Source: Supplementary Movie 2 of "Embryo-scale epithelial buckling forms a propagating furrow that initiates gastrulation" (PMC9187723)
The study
In normal gastrulation, a furrow forms along the ventral side of the embryo and the prospective mesoderm is taken inside. The authors combine laser manipulation, imaging of living embryos and 3D computer modelling to ask what part forces at the apical cell surface play.

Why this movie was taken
It is a perturbation experiment. An infrared femtosecond laser (950 nm) is used to cut the apical actomyosin network of the ventral tissue repeatedly, over a grid-patterned region, during imaging on a confocal microscope (40x objective). The embryo expresses Spider::GFP (membrane) and Sqh::mCherry (myosin II regulatory light chain). Three stacked panels show the same view: membrane (grey, top), MyoII (grey, middle) and the merge (membrane green, MyoII red, bottom). The printed clock runs from 00'00" to 14'57" over 346 frames, about 2.6 s per frame on average. The stated scale bar is 10 µm, although the size of the cells suggests it may be longer. Which end is anterior is not stated.

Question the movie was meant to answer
What happens to the ventral cells and their position when the apical actomyosin network is cut repeatedly?

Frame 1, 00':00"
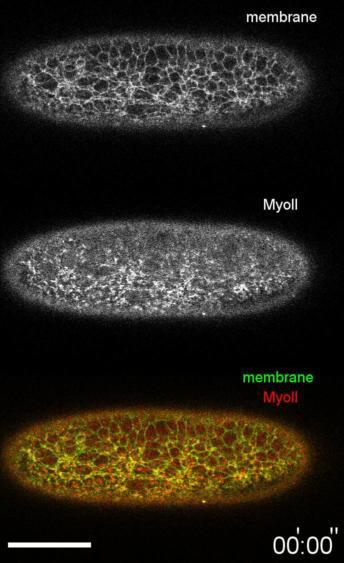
The ventral epithelium of this embryo has already begun apical constriction, the step that normally precedes folding. At this stage the embryo is a single layer of columnar cells around the yolk. In prospective mesoderm, other work shows that Twist and Snail, acting through Fog signalling, T48 and RhoGEF2, activate Rho1 and Rho kinase at the apical cortex [PMC7054018]. MyoII then pulls on a medial actin meshwork anchored to adherens junctions, linking the cells into a contractile sheet whose tension is highest along the embryo's long axis [PMC7054018].

Here MyoII forms dense patches in a band running nearly the full length of the tissue in view and lying toward one flank, so the ventral midline is probably rolled slightly off centre. The section is only about 30 cells long, well short of a whole embryo, so its two ends are not the poles. Within the band, Spider::GFP outlines crowded, small, irregular apices mixed with larger ones, some drawn out along the long axis, as expected when constriction is uneven and neighbours stretch one another. Cells on the opposite flank keep wider, cleaner outlines and only diffuse MyoII, fitting a more lateral, non-constricting fate. No closed furrow is visible.

Repeated cutting will test whether this apical network is needed continuously to hold cells constricted and move them inward, or whether they can continue without it. No cut is recognisable yet.

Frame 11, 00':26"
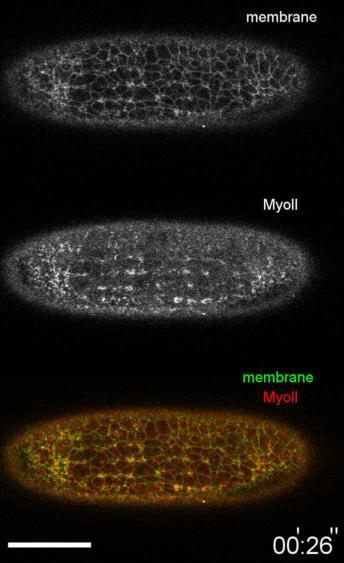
The grid cut breaks the ventral contractile sheet into isolated islands, and the cells inside it relax within seconds. By 5 s, MyoII and Spider::GFP persist only as rows of spots between the laser lines. By 13–18 s, continuous cell outlines are returning across the dark stripes, so the membranes probably stayed largely intact and had been partly bleached.

MyoII behaves differently: its diffuse signal refills the stripes, as a mobile cytoplasmic pool would, but the dense meshwork does not reform, and the remaining islands shrink and fade. That favours real loss of the cortical network over bleaching alone, although bleached cortical myosin could also recover slowly. The crowded, irregular apices have given way to wider, more regular polygons, as expected if tension had been holding them constricted.

Beyond the grid, both ends keep MyoII patches. At one end the cells look more crowded against the cut edge, probably because their network now contracts against little resistance and the relaxing cells press on them. Later overall dimming also affects uncut cells, so it is not myosin loss.

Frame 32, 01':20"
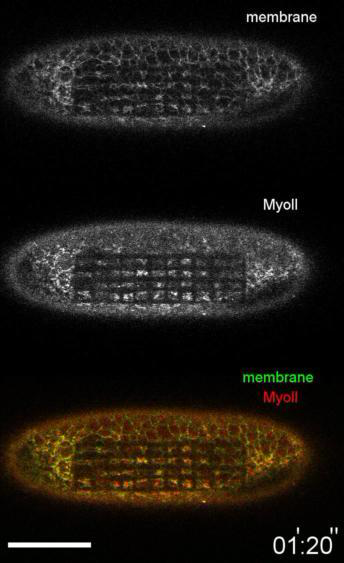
The ventral cells rebuild their contractile network in under a minute, until a second grid cut breaks it up again. From about 36 s, MyoII strands appear between the surviving islands. By 52–72 s they cross the old laser lines and join into a branching meshwork, densest toward the ventral flank. My earlier reading that the meshwork does not reform was therefore premature; it was only slow to return.

Recovery this fast argues that the cells survived with their junctions and membranes working, and that upstream Rho1 signalling, not visible here, probably persisted and recruited MyoII from the cytoplasm. Contraction resumes unevenly: many apices in the band become small and irregular again, while some neighbours with little MyoII stay wide, probably stretched by them.

At 01:20, MyoII is again confined to islands, with Spider::GFP also dimmed along the lines, partly by bleaching. The uncut ends keep dense MyoII. Each cut thus removes tension only briefly, which explains why cutting must be repeated.

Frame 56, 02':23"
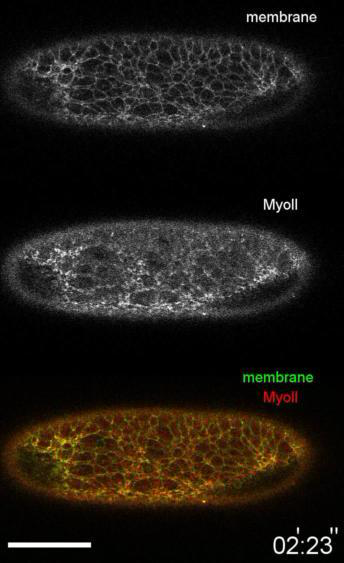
The ventral cells relax and rebuild their network again, while the uncut ends apparently start to bend inward. By 01:31 Spider::GFP shows nearly continuous outlines of widened apices, and the stranded MyoII islands fade through 01:51, consistent with clusters that have lost their anchorage coming apart. From about 02:02 MyoII returns as strands around wide cells, then gathers into a denser meshwork along the ventral flank by 02:23. This roughly 40 s delay resembles the first recovery, so the cells' capacity to recruit MyoII appears largely undiminished. Recovery is patchy, and many central apices remain broad.

Beyond the grid, cells at one end stretch toward a MyoII-rich focus, as if pulled by their intact neighbours. Beside this focus a dark crescent lengthens toward the cut region, and a similar area deepens at the opposite end. The surface there has probably sunk below the focal plane, although tilt could contribute. Much of the cut tissue stays in focus, suggesting that interrupted tension delays its inward movement.

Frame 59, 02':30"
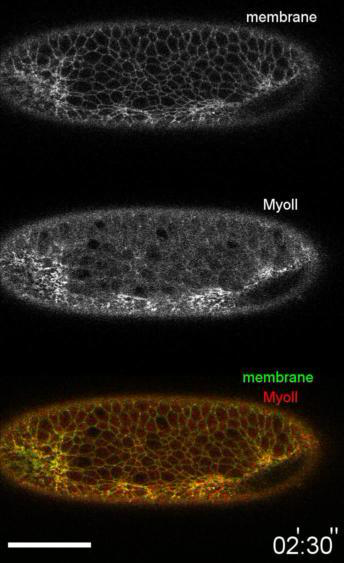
The ventral cells probably did not lose their network here. Between 02:23 and 02:25 the imaging plane appears to have moved deeper. Central MyoII strands vanish in a single frame without laser lines, the embryo's outline widens, and dark rounded areas, possibly nuclei excluding Sqh::mCherry, appear in many cells. The smoother, more regular Spider::GFP polygons in the centre are therefore probably sections below the apices, not newly relaxed surfaces.

This plane instead reveals the apical network of lower-lying cells. The area at one end that was dark now holds a dense MyoII meshwork with crowded membranes, supporting the idea that this intact, contracting tissue lies deeper than the cut cells, although the embryo's curvature also contributes. MyoII-rich patches along the ventral flank also remain strongly networked, and cells at both ends are drawn toward them. The crescent at the opposite end stays dark, so its surface may be deeper still. From 02:25 to 02:30 little else changes.

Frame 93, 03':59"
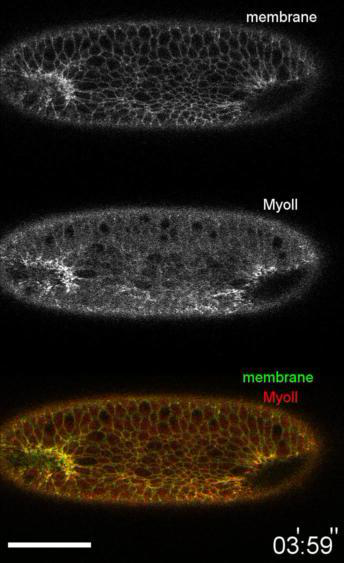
A third round of cutting severs the ventral network at 02:33 and again at 02:38, while the uncut ends keep pulling inward. The flank's dense MyoII patches become short, straight rows between laser lines, and MyoII and Spider::GFP drop together in a rectangle over the central cells. Because this plane lies below many central apices, some apical network there may have escaped the cut.

At one end, MyoII and crowded membranes condense into a compact focus that advances toward the cut region. By 03:59 MyoII forms a bright rim around a darker centre, as expected if the most constricted apices are sinking below this plane and leaving the pit's walls in view. A MyoII-rich rim also persists beside the dark crescent opposite. Neighbouring cells are drawn out toward both foci, and lateral cells on the wider flank lengthen toward the ventral side, probably pulled there.

From about 03:04 to 03:15, roughly half a minute after the second pass, a finer, stranded network spreads on the flank among small apices, some elongated along the embryo's axis, suggesting tension is being re-established between the ends. Sparse central MyoII remains ambiguous at this depth. The middle still forms no continuous furrow.

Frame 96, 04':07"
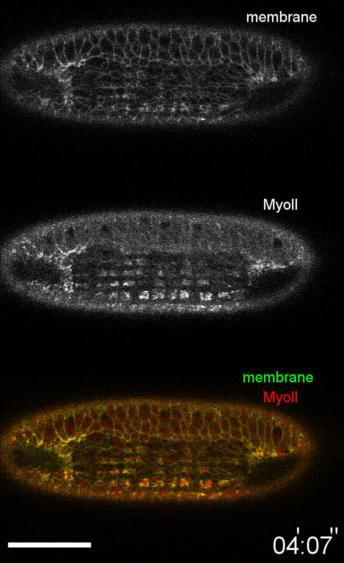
The middle ventral cells carry a dense apical network again, and a further grid cut now breaks it up. At 04:01 MyoII strands appear across the band, densest along the flank, within a single frame. This is too fast for recruitment, and the embryo's outline narrows, so the plane has probably returned toward the apices. The sparse central MyoII at 03:59 was therefore largely a matter of depth, not missing network. The cells may have rebuilt this network since 02:38, or partly kept it, because those cuts were made with the plane below their apices.

In this shallower plane the previously bright end focus becomes a dark hollow rimmed by MyoII, matching the opposite end. This strengthens the case that both uncut ends have sunk inward while the middle stays near the surface.

By 04:07 MyoII is confined to islands, brightest where the meshwork was densest, and Spider::GFP is dimmed along the lines, partly by bleaching. MyoII survives at the pit rims and outside the grid, so the ends can probably keep pulling. It is too early to judge whether the cut apices have relaxed.

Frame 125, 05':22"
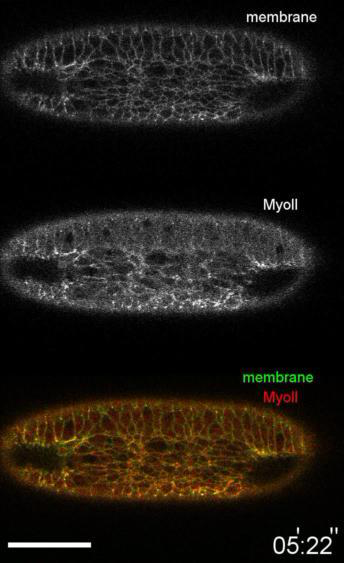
The ventral cells are cut once more at 04:17 and then rebuild their network a fourth time, but their apices now relax under a pull from the sunken ends. The second pass, ten seconds after the first, dims the islands and the spaces between them again. MyoII islands fade through 04:33 while Spider::GFP outlines return across the cut lines. The cells then emerge largely drawn out along the embryo's axis, most clearly beside the two pits, rather than as the more regular polygons seen after the first cut. With their own contraction interrupted, they probably yield to the intact tissue at the ends, though residual grid bleaching exaggerates the streaks early on.

MyoII strands reappear on the ventral flank by 04:46, about 30 s after the second pass, and thicken there through 05:22. Central strands follow more slowly, around 05:09, leaving some wide, MyoII-poor cells between small ones. Upstream activation thus probably persists.

Both pits stay dark. The MyoII rim between one pit and the cut tissue weakens, through dispersal or sinking out of focus, while its lateral arc remains. The middle still shows no furrow, even as its network recovers.

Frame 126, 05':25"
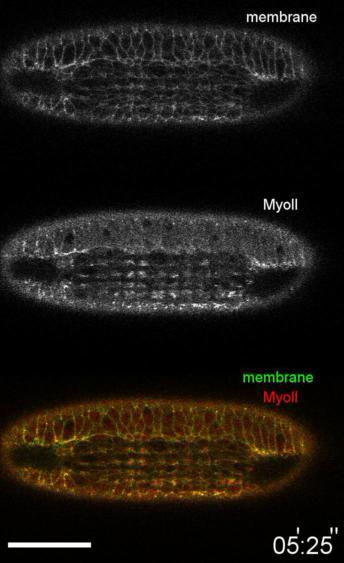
The ventral cells lose the connected network they had just rebuilt, as another grid cut severs it within one frame. MyoII strands linking small and wide apices at 05:22 are reduced by 05:25 to rows of islands, brightest where the meshwork was densest. Spider::GFP also fades along the lines, partly from bleaching, so the streaks do not yet show whether the apices have relaxed.

The rounds of cutting that began at 00:05, 01:20, 02:33, 04:07 and now are 73–94 s apart, some with a second pass within 10 s. Since rebuilding takes about 30–40 s or more, the cells get only a short spell of linked contraction each cycle.

Along the uncut lateral border, MyoII and membrane now trace a smoother line from one pit toward mid-embryo. Neighbours may be straightening as uneven ventral pulling stops, though the grid edge could simply expose this border. Both pits persist essentially unchanged.

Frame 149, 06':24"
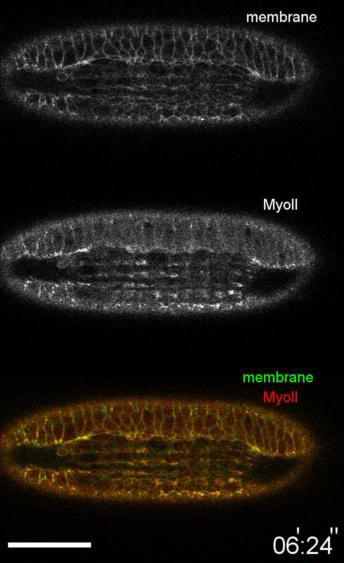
The ventral cells complete another cycle of relaxing and rebuilding, then lose their network to a new cut at 06:22. MyoII islands fade through 05:53 while Spider::GFP outlines return as nearly continuous polygons. MyoII strands reappear around 06:04, about 40 s after the cut, and thicken by 06:14, most strongly on the flank. At 06:22 MyoII is back in rows of islands and Spider::GFP is dimmed along the lines. This round comes 57 s after the last, sooner than the earlier 73–94 s, so the linked network lasts even less time.

One pit lengthens by about a cell toward mid-embryo in an unchanged plane, its tip reaching between drawn-out cells, so the intact end is probably still drawing neighbours down. Recovered cells near the pits remain drawn out toward them, whereas many mid-embryo apices are less elongated, as expected if the intact ends' pull weakens with distance. A few wide, MyoII-poor cells beside the lateral border stay wide throughout, perhaps stretched by contracting neighbours or damaged. The middle still forms no furrow despite repeated MyoII recovery.

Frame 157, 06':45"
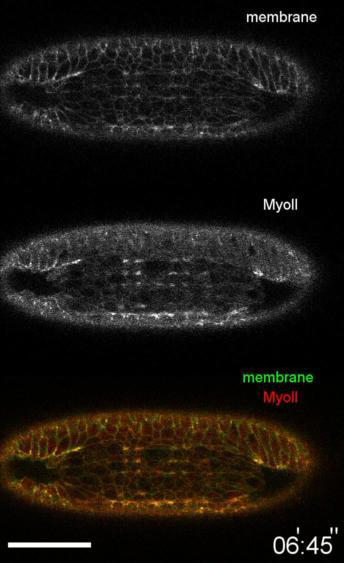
The ventral cells are cut twice more, at 06:30 and 06:43, so they stay disconnected for longer than after earlier cuts. From 06:27 a slightly shallower plane shows the MyoII islands more sharply; at 06:30 the spaces between them darken again in the grid pattern, and the islands then look more compact. Clusters may also contract locally once severed. By 06:43 the MyoII- and membrane-rich lateral border at mid-embryo has itself become a dashed row. The embryo had moved within the field by more than a cell width while the grid stayed put, so the laser now reached that border.

The straight MyoII line along the opposite flank appears in one step with the 06:30 pass, runs the length of the grid and moves with the embryo, so it is a mark left in the tissue at the grid's edge rather than a cell cable.

At 06:45 the plane moves deeper, and Spider::GFP suddenly shows wide, connected polygons with weak MyoII. Cells at the mid-embryo border then form a continuous sheet with the ventral tissue, which suggests its earlier sharp line owed much to the cut edge or depth. Cells beside both pits still fan toward them, while the middle remains unfolded.

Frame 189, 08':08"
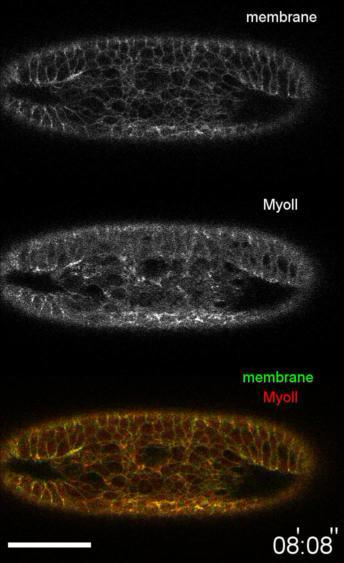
The ventral cells rebuild their network during an uncut spell of about a minute and a half, among the longest so far, and the pit at one end deepens toward mid-embryo. MyoII islands fade by 06:58, then strands form around the central cells from about 07:14. On the flank, the straight MyoII line gives way to a branching meshwork, as a temporary laser mark would.

Central recovery is sparse and uneven: MyoII gathers at a few junctions between small apices while neighbours swell into wide, rounded cells. One beside the lateral border enlarges and stays nearly empty of MyoII, probably stretched by contracting neighbours, though laser damage is possible. Part of the sparseness may reflect a plane below some apices.

The advancing pit nearly doubles in extent by 08:08 in an unchanged plane, its tip moving two to three cell widths, so tissue beside it is probably sinking, helped by the reconnected network. The opposite pit narrows only slightly, with flanking cells lengthening toward it as if drawn in. The middle still shows no furrow, although more than a minute has passed without a cut.

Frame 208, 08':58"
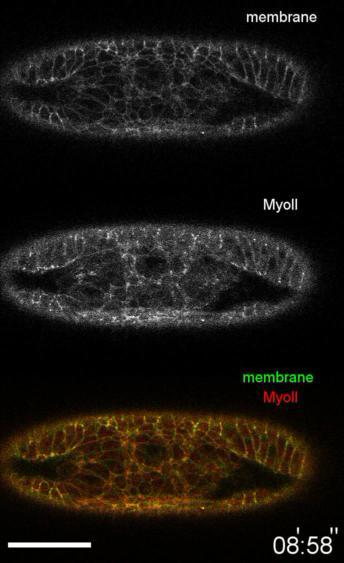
A new cut at 08:14 disconnects the ventral cells again. The branching MyoII meshwork on the flank becomes straight rows, and Spider::GFP in the middle dims into faint stripes. Membrane outlines return by about 08:42, showing wide cells in the middle and, beside the pits, cells drawn out along the embryo's axis.

MyoII recovery looks weaker than before. By 08:58 strands join a few junctions between the wide cells, but the flank is still streaky, although the usual 30–40 s have passed. Accumulated damage or bleaching, or waning activation, could explain this, as could a small focus change, since the embryo's outline narrows with the cut. The wide, MyoII-poor cell near the lateral border persists.

The larger pit, which had been spreading while the network was reconnected, now almost stalls: it hardly extends toward mid-embryo in the 45 s after the cut. That fits my suggestion that linked contraction in the ventral sheet helps tissue beside the pit to sink, although the match in timing is only one event. Its lateral edge forms a long, taut-looking line toward which lateral cells stretch, so the intact end tissue probably still pulls. The middle still forms no furrow.

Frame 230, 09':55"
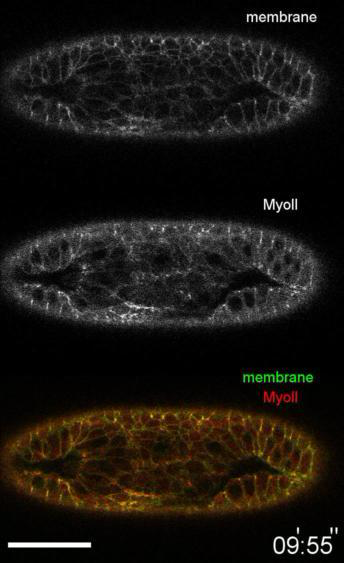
Another cut at 09:08 disconnects the ventral cells, leaving MyoII in straight rows across mid-embryo and along the flank. The flank rows do not fade like earlier islands: within 10–20 s they bend and join, and by 09:55 they have thickened into a bright bundle beside a dense patch. This is too quick to need a wholly new network, so surviving MyoII was probably drawn together and then added to, which weakens my suggestion of waning activation, at least there. Central cells regain only sparse MyoII, with faint strands along the embryo's axis between wide apices; bleaching, damage or a plane below their apices could explain this.

The plane has probably moved deeper, since the embryo's outline widens from 09:00 and rounded areas, likely nuclei excluding MyoII, appear in lateral cells. That shift could account for the larger pit's abrupt initial narrowing. Afterwards, the pit shrinks steadily from its outer end while its tip still creeps toward mid-embryo, and cells on its flank side continue to come into view as tall, side-on profiles extending toward it, so its walls are probably drawing together as lateral cells are pulled in. The middle still forms no continuous furrow between the two pits.

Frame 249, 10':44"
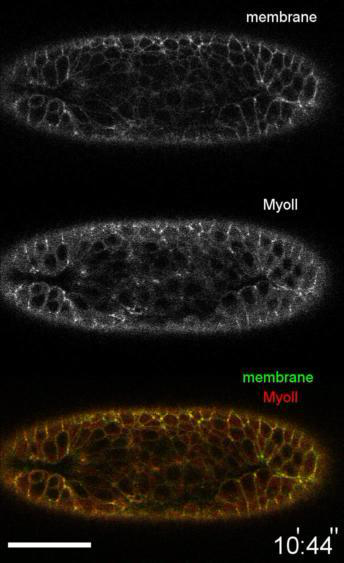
The uncut ends appear to be folding further, their walls coming together while the middle ventral cells remain an unfolded sheet. By 10:11 the larger pit has narrowed to a slit ending in a membrane- and MyoII-rich seam, probably where opposite walls meet. The abrupt first step is partly a deeper plane: dark areas, likely nuclei excluding MyoII, appear in many more cells. Cells at both ends remain elongated toward the pits, as expected if the intact tissue is still pulling.

The ventral sheet is cut again at 10:00 and 10:08. On the flank, the MyoII bundle becomes straight, broken rows. Strands visible by 10:11 are too early to be rebuilt network and probably reflect the new plane; they then shrink gradually, like earlier severed islands. At 10:44 the plane moves back up, the flank strands drop within a frame and the middle stays dim while uncut lateral cells brighten, so one more cut is likely, though the focus change partly hides it.

The middle cells show rounded profiles and only scattered MyoII spots, but this plane probably lies below their apices, so network recovery cannot be judged there.

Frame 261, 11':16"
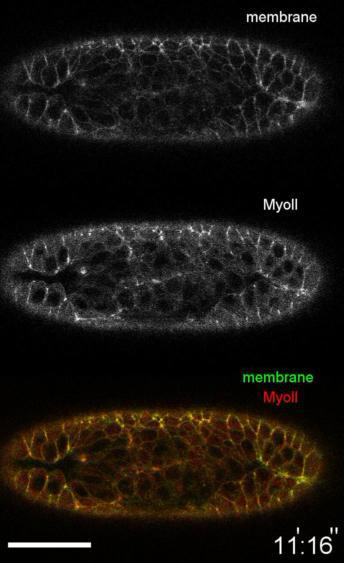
The ventral cells regain some linked MyoII within about half a minute of the last probable cut. The remaining flank strands thicken and branch through 11:05, so the shrinkage I noted by 10:44 was not the start of lasting loss. From 10:50, MyoII spots between mid-embryo cells join into a thin strand along the embryo's axis, clearest at 11:16. It probably marks junctions pulling between the two ends, although it could also be the first sign of a shallow fold; Spider::GFP shows no paired walls there.

At 11:16 the flank meshwork is replaced within a frame by a straight line, but the cells were probably not cut. The embryo's outline narrows, MyoII over the former grid brightens with the rest of the tissue, and no laser pattern appears, so the plane has moved toward the surface. The line is therefore probably a superficial cell edge, the deeper meshwork having left the plane. The slightly wider larger pit likewise need not mean real reopening.

At the opposite end of the section, the membrane- and MyoII-rich seam persists with cells still fanned toward it. The ends therefore stay folded while the middle remains an open sheet.

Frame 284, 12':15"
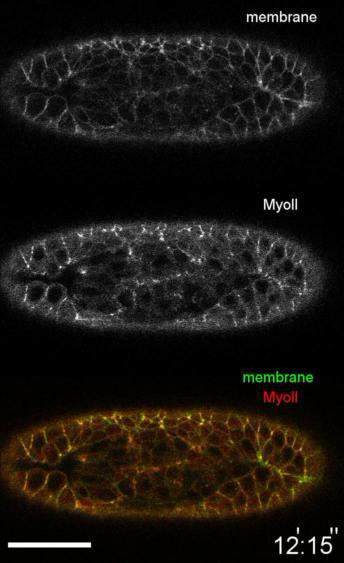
The uncut ends draw more lateral tissue toward their folds, while the middle ventral cells stay open and only loosely connected. At the end with the seam, tall cells on its flank side come into clearer view and line up obliquely toward mid-embryo by 12:15, probably because the folded tissue is pulling them, although a small depth change could contribute. The opposite pit stays a slit without steadily widening, so 11:16 did not begin a reopening. Two cells in its wall look rounder, with MyoII around them, perhaps bulging where tension across the cleft is low.

The axial MyoII strand in the middle persists as a beaded, somewhat fainter line. Spider::GFP still shows no paired walls there, which argues against an early fold.

No cut falls in this minute, so the middle has now had about a minute and a half without one, longer than earlier networks needed to reconnect, yet its MyoII stays sparse. Damage, bleaching or waning activation could limit it. The straight flank MyoII line lasts throughout and continues into the curved border of a wide cell, as expected for a taut cell edge. The flank meshwork does not return, whether through damage or depth.

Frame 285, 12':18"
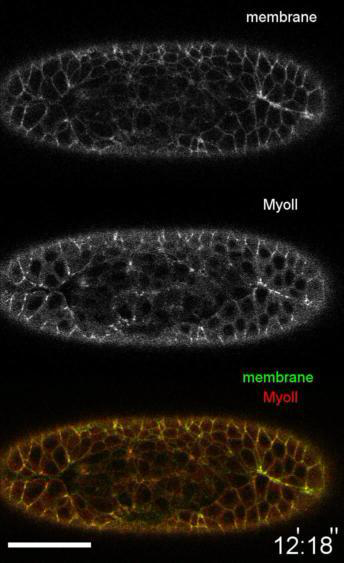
The tissue itself probably changed little in these three seconds. The plane appears to have moved deeper, because the embryo's outline widens and shifts, and dark rounded areas, likely nuclei excluding MyoII, become clearer in many end and lateral cells.

This deeper view is informative about the folded ends. At one end, the seam becomes a nearly continuous line rich in Spider::GFP and MyoII, as expected where opposing walls are pressed together. At the opposite end, the slit looks narrower, with cells nearly meeting across it, so this fold is probably tighter below its mouth; rapid closure is unlikely.

The axial MyoII strand in the middle becomes shorter and fainter, and no paired membranes appear beneath it, which further weakens the idea of an early fold. The straight flank MyoII line gives way to scattered spots and a cluster of small profiles, so it was confined to the more superficial level, in keeping with an apical cell edge.

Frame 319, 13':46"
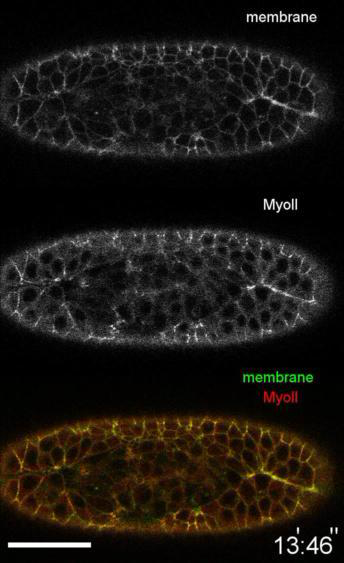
The folded ends continue to close, probably by drawing opposing walls together, while the middle ventral cells remain an open sheet. The Spider::GFP- and MyoII-rich seam becomes more continuous and gradually lengthens toward mid-embryo, with a branched inner tip from about 13:02. Neighbouring cells still converge there, suggesting that more wall tissue is being zipped into the fold. At the opposite end, cells from both sides come to meet across the inner part of the slit, leaving a narrow gap nearer the edge of the section. These steps are gradual, favouring real movement, although nuclei become slightly clearer, so some depth drift is likely.

In the middle, the axial MyoII strand fades to scattered spots and still no paired walls appear, making my early-fold idea unlikely. No new cut is recognisable, so the sheet has stayed unfolded for about three minutes without one. This plane probably lies below the apices, so weak MyoII cannot be read as failed recovery. A cluster of small, MyoII-rich profiles persists on the flank, perhaps a locally contracting patch.

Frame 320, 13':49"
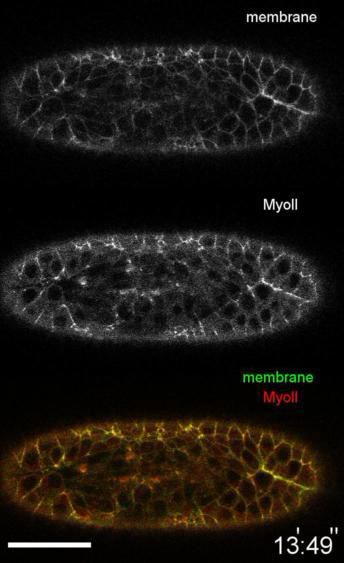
The ventral tissue probably changed little in these three seconds. The embryo's outline shrinks on all sides within one frame, so the plane has moved back toward the surface and again samples the middle cells nearer their apices.

There, MyoII reappears as a broken strand along the embryo's axis, with a few bright clusters toward the slit and beside the lateral border. This is too fast for recruitment. The fading I described up to 13:46 was therefore largely a matter of depth, and some junctional network survives in the repeatedly cut tissue. It remains sparse, probably carrying limited tension, and Spider::GFP shows only a faint trace along the strand, without clear paired walls, so there is still no evidence of a fold.

The flank cluster resolves into fine MyoII spots, as expected for small, constricted apices. The seam at one end stays continuous at this shallower level, supporting the view that its walls are pressed together up to near the surface.

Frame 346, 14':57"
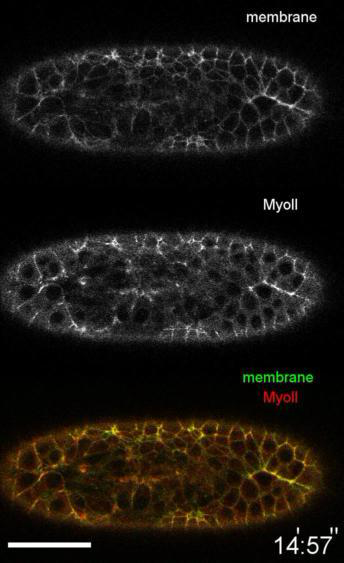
The middle ventral cells end the movie unfolded between two folded ends. The seam stays continuous, and MyoII fades somewhat toward the edge of the section while remaining bright near the branched inner tip. At the opposite end, MyoII gathers gradually along the cell edges bordering the slit, probably keeping its walls under tension.

In the middle, the axial MyoII strand persists but barely strengthens, without paired walls. Two cells beside it show enlarging, rounded profiles, one becoming oval across the embryo's axis; they may be widening under little apical tension, or rising into this plane. On the flank, MyoII and Spider::GFP sharpen by 14:46 into a compact network, with a straight, cross-linked strand by 14:57; no grid pattern accompanies it, so local contraction is the likelier reading.

Over 15 minutes, failed folding thus coincides with the tissue that was repeatedly disconnected, while uncut ends folded. This fits a need for linked apical contraction. Yet no cut is recognisable in the last four minutes, and the middle still neither folds nor rebuilds a dense network. Interrupting tension early may therefore have lasting effects, through damage, bleaching, waning activation or a missed window for folding, which this movie cannot separate.

